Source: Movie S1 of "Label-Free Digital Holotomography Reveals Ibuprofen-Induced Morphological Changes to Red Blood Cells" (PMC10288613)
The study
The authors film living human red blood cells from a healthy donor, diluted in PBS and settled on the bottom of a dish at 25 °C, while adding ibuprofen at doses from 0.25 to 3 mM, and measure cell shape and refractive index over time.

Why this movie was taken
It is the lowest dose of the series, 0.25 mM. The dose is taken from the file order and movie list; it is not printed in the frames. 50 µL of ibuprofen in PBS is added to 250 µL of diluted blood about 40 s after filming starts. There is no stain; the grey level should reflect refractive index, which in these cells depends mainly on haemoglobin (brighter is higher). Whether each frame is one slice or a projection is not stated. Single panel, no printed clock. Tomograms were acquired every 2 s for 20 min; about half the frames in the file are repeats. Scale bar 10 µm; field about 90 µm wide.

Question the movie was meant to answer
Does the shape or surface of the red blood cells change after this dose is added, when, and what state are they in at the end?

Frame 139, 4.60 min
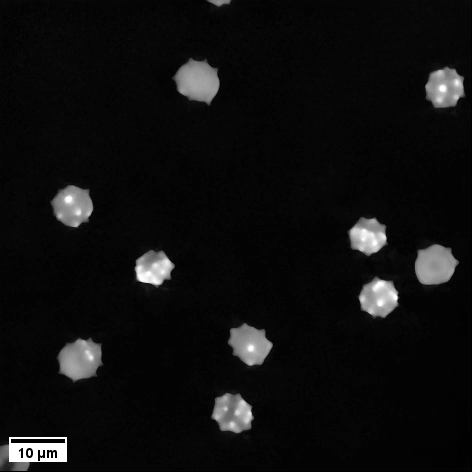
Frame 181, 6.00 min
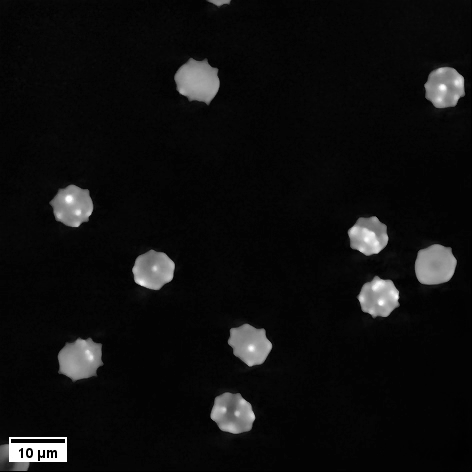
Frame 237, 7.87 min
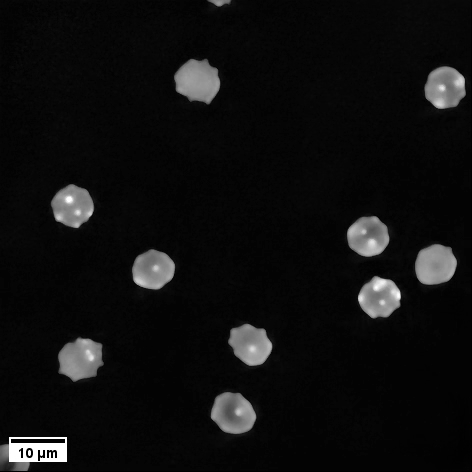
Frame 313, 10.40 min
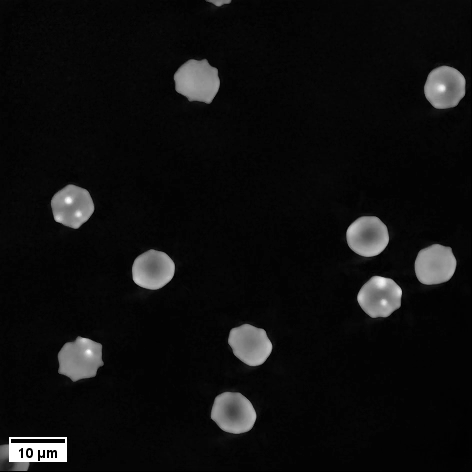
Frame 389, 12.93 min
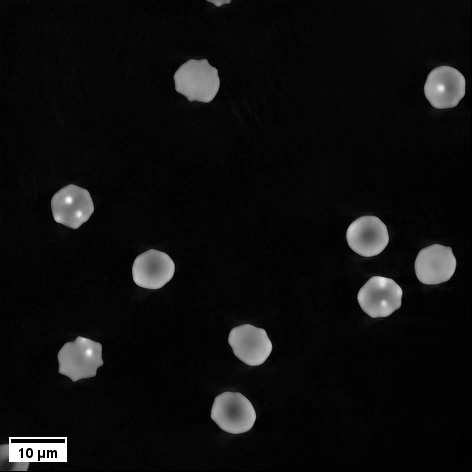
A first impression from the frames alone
Last bumps hold for minutes, creep outward, then collapse into the rim within tens of seconds. Seen: recovery is stepwise. Single bumps stay bright for minutes while the dimple reopens beside them, then blend outward into the rim between nearby frames. The lower cell of the pair does this as late as about 19.3 to 20 min, after its shape had hardly changed for about 9 min. The far-edge bump and the leftmost cell's weaker bump also drift outward without being lost. Known: red cell shape models allow metastable shapes. Inference: a bump may be a locally stable structure with an energy barrier, pushed outward by the reopening dimple, and lost when leaflet imbalance falls below a threshold or by thermal escape. Slow outward creep of a single spicule before loss is not explained by the background.

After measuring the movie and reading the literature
Some last red cell bumps vanish within seconds
As red cells recover from a low dose of ibuprofen, some leftover surface bumps last for minutes and then flatten within about 20 seconds, but others fade more slowly, and a general outward creep was not shown.

Red cells given a low dose of ibuprofen crenate within a minute and then slowly smooth out. The first reader claimed that the last bumps hold for minutes, creep outward, and collapse into the rim within tens of seconds.

As a general rule this fails. I measured ten losses in the two movies that recover. Six fell from 80% to 20% of plateau contrast in about 20 s: four of five at 0.25 mM but only two of five at 0.5 mM, and both of those had dimmed beforehand. The other three at 0.5 mM took 36 to 128 s, and one at 0.25 mM faded over 56 s before a final drop, its label depending on the plateau chosen. Only four of ten both lasted over five minutes and went fast. The clearest is in the lower cell of the pair: one bump followed from 0.8 to 19.7 min and lost in 12 to 20 s, in a cell whose area had been steady since 11 min. Even it dimmed and shifted slightly first.

The creep is real in a minority. Three of ten bumps at 0.25 mM moved outward 0.5 to 0.9 um, more than widening, drift or peak shift on a dimple gives. Over both movies it is not significant (p=0.055 among survivors; 0.21 before loss), and earlier motion was inward in 10 of 12. A synthetic fixed bump appears to slide by pixels once faint, so the last slide into the rim may be fading in place. At 1.5 and 3 mM cells do not recover by eye; 1 mM was not opened.

What is seen is loss of bumps one at a time, some abrupt. Why is untested: there is no height, skeleton or leaflet measurement, and too few events for waiting times. Slow dimming before some losses suits a slowly crossed stability limit; a late loss in a cell of steady area leaves thermal escape possible. A single critical radius came out against (0.20 to 0.61 of the way to the edge).

The source already reports spicules moving, merging, splitting and dissolving, and shows one dissolution in Fig 5N-P that matches the upper cell in timing. Its Fig S4 and S5 plot whole-cell shape only, and one of its two 0.25 mM fields changes much less. The nearest other paper opened, PMC6474605, models the shapes without single-spicule loss in the passages read. What remains new is a modest set of counts and durations.

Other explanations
1. Fixed bump against a deepening dimple (image effect). For: synthetic peak shift, large when faint. Against: 0.1-0.4 px cannot give the 2.8-4.9 px of three clear bumps. About 10% for all of the motion, 60% for the final slide.
2. Thermal escape over a barrier. For: losses spread over 8.3-19.7 min at 0.25 mM, including one long after cell area levelled. Against: prior dimming and the slow losses (4 of 10). About 15%.
3. Gradual decay with no instability. For: 3 of 5 losses at 0.5 mM take 36-128 s, and mid-low at 0.25 mM fades over 56 s. Against: 6 of 10 fast drops. About 15% as a general account.
4. Tilt or rolling. For: the two leftmost-cell bumps share an early shift to the lower right. Against: their separation grows later. About 5% alone.
5. Merging, splitting or loss of neighbouring spicules moves the survivor. For: seen in the upper cell at about 7-7.9 min; early inward motion 10 of 12. Not excluded; may add to any of these.
6. Contact with the dish holding some bumps: untestable in 2D.

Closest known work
Nearest opened: PMC10288613, the source. Same: spicule movement and dissolution within seconds at 0.25 mM, most probably including one of the losses measured here. Left as new: counts and durations over 10 losses in two doses, long-lived survivors, a late loss in a cell of steady area, and early inward shift. PMC6474605 (opened at keywords): minimum-energy model of the stomatocyte-discocyte-echinocyte sequence; same shapes, no single-spicule loss dynamics in the passages returned, and no match for metastable, hysteresis or local minimum. PMC9132841 and PMC12628744: listing only, not opened; shape models. PMC1301974 (Mukhopadhyay, Lim and Wortis 2002): tried, not in the open collection, so its content is untested here. Ten searches gave no open paper on spicule drift in recovery; older echinocyte work is poorly covered.

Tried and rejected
General fast collapse: rejected after extending the test to 0.5 mM (6 of 10); my first version rested on 4 of 5 at one dose. General outward creep: not significant. One critical radius: rejected. Widening, drift and repeated frames as full explanations: rejected. Waiting-time fit: not attempted, too few events. First segmentation failed for three cells and was redone with holes filled. Tracking faults: upper-pair track jumps between bumps at 7 min, so its -0.78 um is not a true movement; 0.5 mM cell 205,414 excluded for jumps; third 273,166 track is short. Fast or slow label depends on plateau window for mid-low.

